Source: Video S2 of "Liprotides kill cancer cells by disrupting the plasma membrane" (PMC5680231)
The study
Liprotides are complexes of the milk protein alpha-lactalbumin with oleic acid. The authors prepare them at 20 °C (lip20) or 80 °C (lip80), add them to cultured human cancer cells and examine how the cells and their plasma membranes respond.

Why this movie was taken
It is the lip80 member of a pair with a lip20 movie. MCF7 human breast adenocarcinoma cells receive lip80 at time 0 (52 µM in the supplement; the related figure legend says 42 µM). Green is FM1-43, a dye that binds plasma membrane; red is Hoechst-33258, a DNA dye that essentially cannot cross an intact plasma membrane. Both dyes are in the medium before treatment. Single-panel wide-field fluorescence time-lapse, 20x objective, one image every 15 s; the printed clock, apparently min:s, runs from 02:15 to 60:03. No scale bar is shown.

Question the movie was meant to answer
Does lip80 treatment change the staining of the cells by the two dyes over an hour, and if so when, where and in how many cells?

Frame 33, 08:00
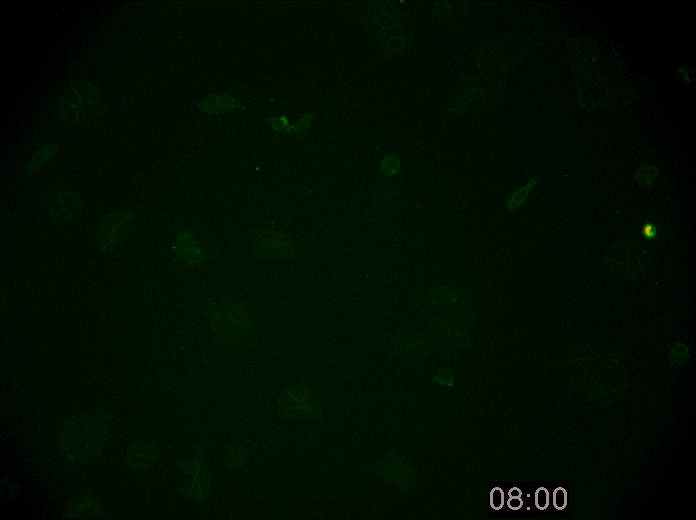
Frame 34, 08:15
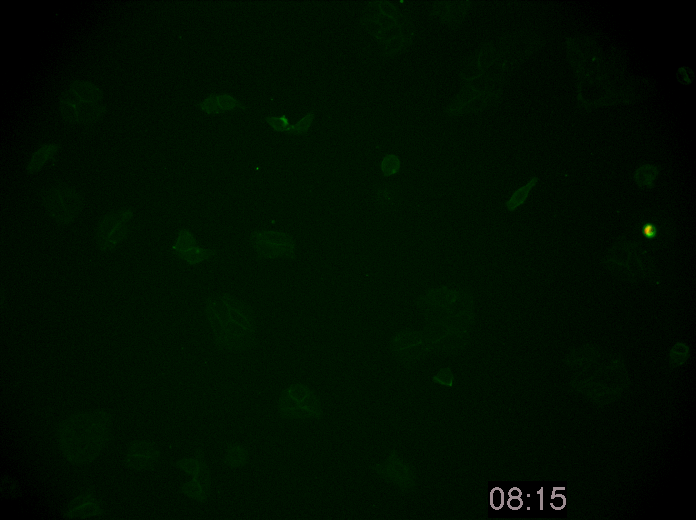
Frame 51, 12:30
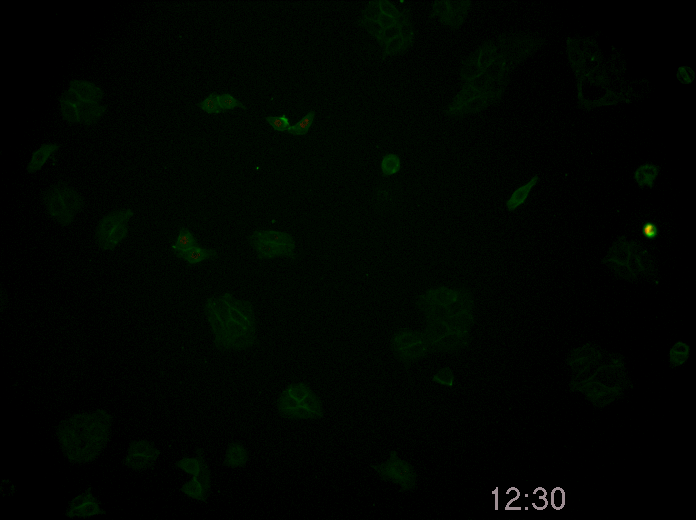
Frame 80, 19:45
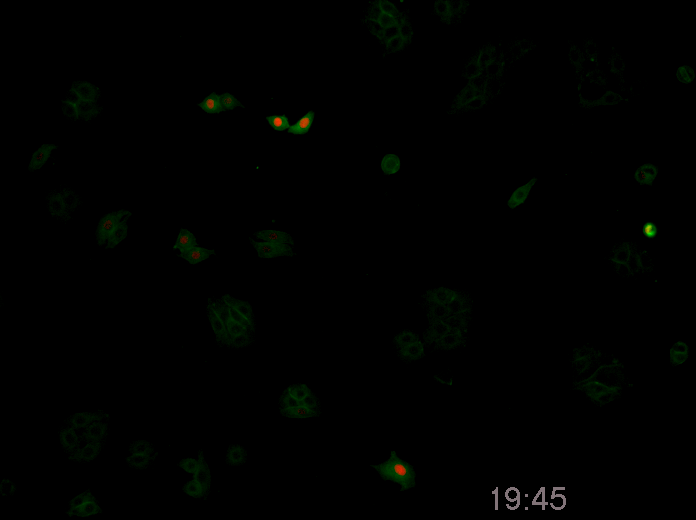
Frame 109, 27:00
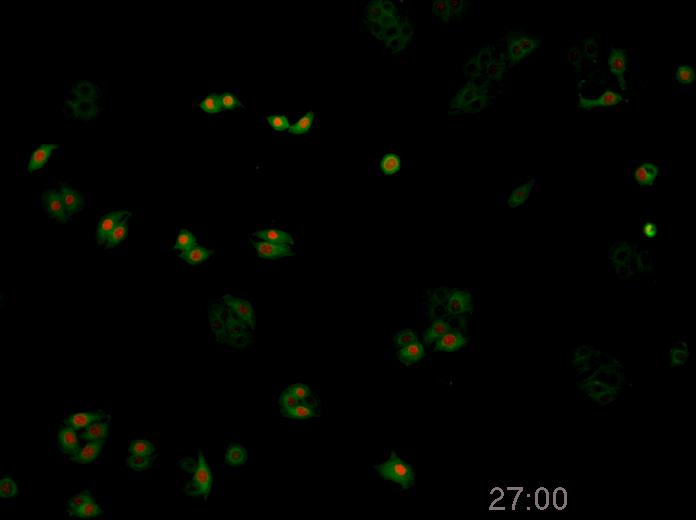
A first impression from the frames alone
FM1-43 redistributes in many Hoechst-negative cells at about the same time, while Hoechst entry is spread over about 50 minutes. Seen: at 12:00-12:30 these islands carry FM1-43 mainly as contact lines. By about 18:45-22:00 several separate islands show cytoplasmic haze around dark round nuclei, before most of those nuclei carry clear Hoechst. Known: FM1-43 should stay at the surface of an intact cell apart from endocytosis. Inference: there may be two stages, a shared early one (dye flip across a loosened bilayer, stimulated endocytosis or repair-linked membrane uptake) and a later opening whose time is particular to each cell. The notes mention the haze but not its approximate synchrony. A focus change or the altered display scaling at about 17:00 could also reveal nuclei in all islands together.

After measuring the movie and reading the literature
Early Hoechst entry probably hidden by display floor
The membrane dye does begin to haze the inside of most cells before their nuclei look stained, but it builds up slowly rather than in one step, and in two sister movies with no dark cut-off almost every nucleus is already taking up a little DNA dye by about 11-14 minutes, so the "membrane dye first, DNA dye later" order is probably made by the display.

The decisive test cannot be run. In this movie the red background is exactly zero and 87% of nuclear red pixels are zero at frame 60; searching 40 late nuclei for rare brighter pixels recovered nothing useful. No untreated movie with these dyes exists. What follows about early Hoechst comes from sister movies.

The reader saw something real. Between about 11 and 22 minutes, islands of MCF7 cells that first show FM1-43 along contacts acquire a cytoplasmic haze around dark nuclei, before red appears in most of them. The contrast of cytoplasm over nucleus, which ignores the shifting black level, rises in 60 of 65 late cells. Focus, drift and gain do not explain it.

It is not a synchronous event: a step beats a straight line in only 22 of 65 cells, and simulated straight ramps look equally synchronous. It is not a transfer from contacts, whose contrast rises until about frame 70. And it sets FM1-43's early ramp against Hoechst's late rise; the steep FM1-43 rise is itself staggered with Hoechst (rho 0.92).

Two lip80 sisters, S4 without and S5 with calcium, keep red above zero. Nuclear Hoechst contrast there is above background in 50 of 60 and 49 of 51 nuclei by about 11 minutes and in all 111 by about 15 minutes; cytoplasm control patches pass in 6 and 1 of 100 at 11 minutes, 13 and 2 at 15. Among cells with a clear FM1-43 hole, those with Hoechst below 0.5 are 0 of 23 and 0 of 33 at frame 60. An artificial floor on their red delays and widens the apparent onsets.

Some results go the other way. At frame 40, 6 of 14 (S4) and 3 of 11 (S5) cells with a hole have little Hoechst, so a brief FM1-43 lead in some cells remains possible. Early FM1-43 and Hoechst do not correlate positively between cells, so one common leak is not shown. The late stagger in S2 is genuine.

Best supported is progressive uptake of both dyes, becoming steep at a time particular to each cell. The cause is untested: Hoechst-33258 can enter intact cancer cells through a KCa3.1-linked route and slowly by itself, and FM1-43 may simply be endocytosed.

The paper reports cytoplasmic FM1-43 and nuclear Hoechst without order; Figures 2 and 4 show stills and bulk PI only. HAMLET leakage of vesicles is known. What remains is mainly a caution about clipped displays; a PBS control on raw images would decide it.

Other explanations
1. Genuine FM1-43-only first stage (dye flip, endocytosis) with Hoechst excluded in S2: about 15%. For: 68 of 73 S2 cells and 45 of 84 S1 cells show FM1-43 contrast before displayed Hoechst, both clipped; a minority of S4/S5 cells show a hole with little Hoechst at f40. Against: where red is unclipped the same measure gives 3 of 54 (S4) and 1 of 46 (S5).
2. Early FM1-43 uptake by ordinary endocytosis/dye loading, independent of liprotide, beside slow Hoechst-33258 entry by another route: about 35% as a contributor. For: early signals uncorrelated between cells; no untreated movie; PMC7948979 describes slow passive Hoechst-33258 accumulation over long periods. Against: that paper saw negligible passive entry over 20 min in its cells.
3. KCa3.1-linked Hoechst-33258 uptake in intact cells (PMC7948979): about 10%. ATP-evoked uptake there persisted without added external Ca2+, so the ramp in Ca2+-free S4 does not exclude it. It does not explain FM1-43.
4. Focus change: about 3%; contact width has no step.
5. Display floor creating the green holes: about 3% as sole cause; contrast rises f40-f61 while gain is constant and 0-4% of nuclear green pixels are zero in sampled frames. After f65 clipping makes holes look blacker.
6. Two discrete stages: about 15%. For: steep individual rises in S1, S2 and S4 after a shallow ramp (a check plot). Against: late-half S4/S5 cells fit one exponential Hoechst rise over f40-80 (R2 0.98, median doubling 2.4 and 3.0 min).

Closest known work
PMC5680231 (opened): same movies; cytoplasmic FM1-43 and bulk PI reported. Left as new: single-cell ramp, early sub-visible Hoechst in S4/S5, display-floor caution. PMC7948979 (opened; nearest other paper): Hoechst-33258 enters PI-negative, intact cervical cancer cells gradually by a KCa3.1-dependent route and slowly by passive means; same dye, different stimulus and cells, no FM1-43. PMC2826418 (opened): HAMLET raises fluidity and leaks vesicles; no cell dye timing. PMC4642337 (opened): HAMLET remodels and permeabilises model membranes and blebs tumour cells within minutes; no FM1-43/Hoechst order in the passages read. PMC1624827 (search opening only): nanosecond pulses scramble lipids and permeabilise to small molecules; a lead for dye flip. PMC5696365 and PMC7432481 (search openings only): annexin repair; FM1-43 accumulation as injury readout.

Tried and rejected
First hole measure (wide ring) was negative in many cells because the ring left the cell; replaced by a narrow ring inside the cell mask, excluding contacts. Even the later measure goes negative in rounded cells. Apparent synchrony (SD 7 frames against 25 for Hoechst onset) is forced by the fixed window. Attempt to recover Hoechst below the floor in S2 from rare bright pixels: no usable signal. Focus, drift and gain steps: not found. Steepest-rise times in S5 sit at the end of its record and were not used (rho 0.14); S4 gives rho 0.62. S5's shifted last frame was excluded. My first wording 'no hole without Hoechst' held at f60-70 only; earlier exceptions are now listed. Seven searches (23, 24, 25, 27, 28, 33, 34) found no report of this dye order with liprotides.

